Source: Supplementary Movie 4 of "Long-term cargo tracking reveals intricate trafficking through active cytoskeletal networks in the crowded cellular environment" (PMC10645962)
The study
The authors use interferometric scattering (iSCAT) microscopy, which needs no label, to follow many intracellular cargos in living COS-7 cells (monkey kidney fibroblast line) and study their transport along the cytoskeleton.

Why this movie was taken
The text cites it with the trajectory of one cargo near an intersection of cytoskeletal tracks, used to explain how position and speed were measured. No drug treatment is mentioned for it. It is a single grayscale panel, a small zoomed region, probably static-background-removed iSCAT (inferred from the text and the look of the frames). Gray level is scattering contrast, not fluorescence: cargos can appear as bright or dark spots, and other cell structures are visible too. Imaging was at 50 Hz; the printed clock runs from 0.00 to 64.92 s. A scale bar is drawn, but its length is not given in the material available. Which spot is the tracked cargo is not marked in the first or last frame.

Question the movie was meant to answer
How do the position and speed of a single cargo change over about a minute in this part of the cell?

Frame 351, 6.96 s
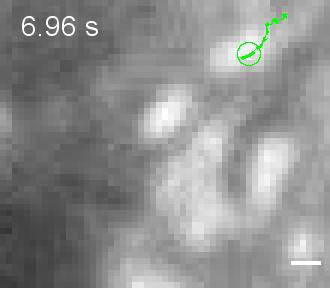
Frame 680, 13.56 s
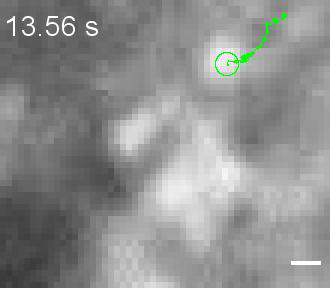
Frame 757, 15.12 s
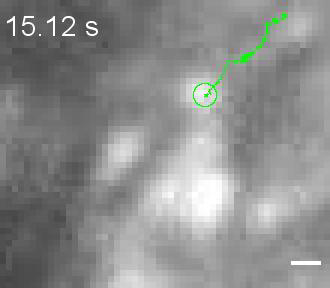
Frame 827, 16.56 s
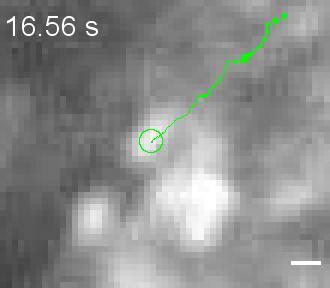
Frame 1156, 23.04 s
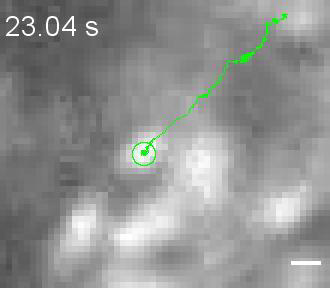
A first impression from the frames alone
The early stalls of the two cargos match in time but not in place. Seen: the neighbour stalls at one place for several seconds while the cargo stalls behind it. When the cargo later passes close to that same place, at about 16.0-16.4 s, it makes its fastest run. Both then stay held until about 34 s at different places and advance again at about 34.4-35.9 s. A fixed obstacle on a common track should stop both at the same place at different times; here the opposite occurs. Inference: a shared mechanical state may set go and stop, for example a filament that slides or bends, a membrane tether, or a local regulatory signal. The earlier summary reports velocity correlation only for the first 16.5 s; the contrast between time-matching and place-matching is the added point.

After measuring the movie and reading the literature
Two cell cargos move as a spaced pair
In one movie, two organelles about two thirds of a micrometre apart made the same four runs at nearly the same times over 42 seconds, but only the first stall supports the idea that place does not matter: the second organelle later stopped for about 20 seconds where the first had waited.

What is missing comes first. This is one pair in one movie. The other-cargo control could not decide: the only usable third body, followed for 5 s, kept its distance to the neighbour about as well as the cargo did. No link or microtubule was imaged, so the mechanism is untested.

The movie follows one organelle near a crowded crossing of tracks in a living COS-7 cell, with a second bright body ahead of it. I tracked both for 42 s, until the leader left the field.

The time match is there at the scale of whole runs. At 60 nm/s, 4 of 4 cargo runs overlap neighbour runs and 4 of 5 the other way (p = 0.019); at 40 nm/s, 6 of 6 and 5 of 6. At 80 nm/s only 1 of 2 and 1 of 5 overlap. Velocities correlate at 0.78-0.91 with the peak within 0.36 s of zero lag, and 0.54-0.75 without the big run. Inside shorter windows, except the last, the correlation is weak. The centres stay 662 +/- 53 nm apart over about 1.6 um, visible without tracking in a kymograph. Drift is excluded.

The place mismatch holds for 1 of the 2 long stall sites of the leader. The cargo passed 116 nm from the 7-12.4 s site at its top speed, though possibly on another track, since the paths lie about 100-170 nm apart. At the 17.5-34 s site it later spent about 20 s, as a shared obstacle or junction would predict. So 'time, not place' is not a rule here.

A compliant mechanical coupling is the best account (about 55%); independent motors in shared traffic remain possible (about 30%). The spacing varies (569-810 nm) and either body may start first, so a rigid rod is excluded. The leader fades and stretches, and 0.7 s of its track in the fastest run is interpolated. Nothing supports a regulatory signal.

The paper plots this cargo's path and speed and calls its pauses congestion. The neighbour is probably drawn in Fig. 3b but not analysed. The paper reports coherent touching dimers, and a referee raised the same doubt about links. Carriage by moving microtubules is a known idea. What is new is one wider-spaced pair. The other movies opened showed no comparable pair.

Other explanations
1. Independent motors in shared traffic, coincidence or common crowding: about 30%. For: four events, weak sub-window correlation, threshold dependence, undiscriminating third-body control, a known jam here. Against: spacing kept through the 0.8 um run and chance-level tests at 40 and 60 nm/s.
2. Obstacles or junctions at fixed places: cannot alone make the early stalls simultaneous, but fits the late one. Leader caught at a junction, coupled follower held, follower reaching the junction later would fit all.
3. One elongated organelle with two bright parts: about 10%. For: the neighbour becomes a rod at 15.5-15.8 s. Against: spacing and angle change, midpoint not dark, brightness uncorrelated, r = 0.02.
4. Stage drift: excluded. Local flow: not excluded; right-hand spot velocity gave r = -0.5 to -0.6 with the cargo and 0.05-0.27 with the neighbour, from an unreliable track.
5. Local regulatory signal: no evidence; under 5%.

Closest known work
Nearest opened: PMC10645962 (source): correlated touching dimers and trimers, plotted spacing about 0.1-0.35 um. Same: shared runs and pauses. Left as new: one resolved pair about 0.66 um apart, not analysed there.
PMC13015778 (passages opened): review proposing cargo co-migration with moving microtubules; cites Kulic et al. 2008 PNAS on microtubule movement in organelle transport, which I did not open.
PMC7759381 (abstract only): co-movement of organelles and microtubules in frog egg extract; much larger scale.
PMC9882315 (abstract only): hitchhiking on early endosomes.
Huang et al. 2017 Nanoscale, 'bidirectional and correlated intracellular cargo transport', cited in the peer review file; not found in PMC and not read; possibly the closest precedent.

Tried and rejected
Whole-field drift: rejected with an injected-shift control. First neighbour track jumped onto the cargo after 16 s: re-seeded. Lower-right tracker all missing, blob tracker wandered after about 25 s, right-hand spot unreliable after about 5 s. Third-body spacing control over 5 s: did not discriminate. Run overlap at 80 nm/s: no excess. Hold-period residuals at 18-34 s: 0.24-0.31 along the axis, -0.25 to 0.33 across it. Place-dwell correlation 0.26, not decisive. Fringe reading of the kymograph's dark band: partly a filter side lobe.

